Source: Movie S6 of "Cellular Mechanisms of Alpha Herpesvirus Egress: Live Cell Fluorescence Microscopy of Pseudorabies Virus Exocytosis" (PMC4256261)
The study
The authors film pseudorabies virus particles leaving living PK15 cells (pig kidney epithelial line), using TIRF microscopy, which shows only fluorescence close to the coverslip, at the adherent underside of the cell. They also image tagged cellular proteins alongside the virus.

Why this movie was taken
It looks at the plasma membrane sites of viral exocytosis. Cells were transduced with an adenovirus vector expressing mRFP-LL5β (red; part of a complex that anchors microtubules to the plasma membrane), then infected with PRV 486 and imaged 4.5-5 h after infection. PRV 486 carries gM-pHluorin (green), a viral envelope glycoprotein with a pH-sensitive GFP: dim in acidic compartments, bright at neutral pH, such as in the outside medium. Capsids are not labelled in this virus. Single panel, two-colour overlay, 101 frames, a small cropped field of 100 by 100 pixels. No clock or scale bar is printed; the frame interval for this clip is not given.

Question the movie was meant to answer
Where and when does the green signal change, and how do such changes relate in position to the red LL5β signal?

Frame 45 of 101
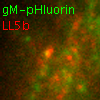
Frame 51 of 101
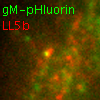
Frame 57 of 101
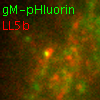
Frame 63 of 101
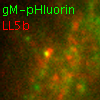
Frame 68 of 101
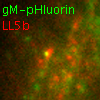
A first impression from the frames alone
The strongest gM gain arises at the edge, not the centre, of an LL5β patch that was already there. Seen: LL5β holds this patch from frame 1 with no distinct gM spot. A compact gM-pHluorin spot rises there from frame 40 and stays to the end, overlapping the patch off-centre. Known: pHluorin brightens when an acidic lumen is neutralised, and LL5β complexes capture microtubule ends near secretion sites in other cells. Inference: a gM carrier fused beside the dense scaffold and its particle stayed trapped under the cell. The scaffold may deliver carriers while leaving only its rim open for docking. One event cannot separate a rim preference from chance, and without labelled capsids the particle could be capsid-free.

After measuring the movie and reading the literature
Virus particle surfaces off-centre on an LL5β patch
In one event, a spot of viral protein lights up and stays on one side of an LL5β scaffold patch that was already there; the images cannot tell whether it sits at the patch's edge or at an ordinary place inside it, and the paper already shows this same event as virus release at an LL5β patch.

What cannot be settled comes first. The claim that virus carriers fuse at the edge of LL5β patches needs many events, registered colour channels and a comparison with random positions. This movie gives one event on one patch, and none of the three other movies opened contains LL5β.

What is seen: the patch is present from frame 1 and barely moves. Green stays near baseline to frame 39, then rises and persists. Bleed-through, drift and repeated frames do not explain it. Part of the slow rise is the authors' temporal filter, but after undoing it the core still needs six or seven frames.

The spot is off-centre, about 2.9 px or 245 nm from the patch centroid. Whether that means "edge" depends on choices. Uncorrected, it lies inside the patch at every contour tried, and 25-62% of patch pixels are closer to the border, so a random landing would look similar. Against this, particles seen in both colours in Movie S1 suggest a channel shift near half a pixel. A correction of that size brings the spot to the outer 16% at half-maximum, and to or past the border at tighter contours. That shift comes from another session with another pixel size. Neither edge nor interior is established.

Fusion is the likeliest cause, but the onset is unusual. The wide signal reaches 92% of its final level while the core is at 56%. In seven chosen events from Movies S3 and S5 the two rise roughly together, mostly faster; only one of those has the same filter, and frame intervals are unknown. I first read the broad onset as viral protein escaping into the membrane, but the total signal does not decay as that predicts. A neutral-pH particle settling into the illuminated layer remains possible, and I lowered fusion to about 75%.

The biology is the source paper's. Figure 7B is this event, with the spot visibly to one side, and the text reports 83% of 150 events at or immediately adjacent to patches, explicitly counting partial overlap. In Figure 7A I judge, by eye, one of four circled events on a patch, one at a border and two beside or between patches, which shows no rule. Related papers place secretion sites or LL5 complexes beside focal adhesions, a different border. I found no map of fusion positions against LL5β borders in a limited search, but one event does not supply one. Delivery by LL5β, rim docking and capsid content are untested here.

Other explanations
1. Rim preference (delivery to the scaffold, docking at its border): about 8% as a real rule. For: 1 of 1 event lies on the outer side; with an S1-sized correction and contours of 0.6-0.7 it sits at or just outside the border (0-5%). Against: uncorrected it is inside the patch at every contour, with 25-62% of pixels nearer the border; frame 40 may be deeper still (±0.6 px). One event gives no rate.
2. Channel misregistration: real modifier. 85 S1 pairings give a median green-red shift of +0.50, -0.14 px, scatter (MAD) 0.28, 0.20. That is a different session and pixel size, and pairs were preselected within 2.5 px. Its sign is opposite to the leftward S6 offset, so it probably does not create it, but its size decides edge versus interior.
3. A particle already at neutral pH settling or coming into focus under the cell: about 15%. For: broad, gradual onset with total signal leading the core. Against: fixed site and no lateral approach seen. Not separable without a capsid label or a pH test.
4. Bleed-through, drift or repeated frames: rejected on checks (red under the spot 225 to 226 across the event).

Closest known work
Nearest, opened: PMC4256261 (source). Same: this very event, fusion at or adjacent to LL5β, spot off-centre in Fig 7B. Different: it does not discuss edge versus centre. Left as new: only an unproven description of where one spot lies within one patch.
PMC4959669 (opened, passages): same assay; gM in glycoprotein events diffuses away, light particles and virions stay punctate.
PMC6605799 (opened, passages): secretion hotspots juxtaposed to focal adhesions, ELKS enriched nearby; adhesion border, not LL5β border.
PMC5399970 (opened, passages): LL5 complexes cluster at focal-adhesion rims without overlapping them.
PMC8918791 (opened, passages): LL5β needed to cluster insulin secretion complexes.
PMC10883806 (opened, passages): HSV-1 preferential egress sites; no LL5β passage returned.
PMC12393827 (not opened, abstract opening only): liprin-α1 clusters localise insulin granule fusion.
The Grigoriev and Ohara-Imaizumi studies were seen only as cited in the source.

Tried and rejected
S6 cross-channel correlation for registration (r about 0.3 at implausible 5-6 px shifts). Tracking before frame 40: no reliable spot. Post-fusion jerk: one onset frame, ±0.6 px, not claimed. Membrane puff: the early signal is broad, but the total does not decay as diffusion predicts, so it is not claimed. Filter inversion was checked on 1 similarly filtered event (S5 Rab7a, fast step); the other six comparison events were read without inversion. Bleed-through, drift and repeated frames rejected. A numerical border map from Fig 7A was not made; only a count by eye.

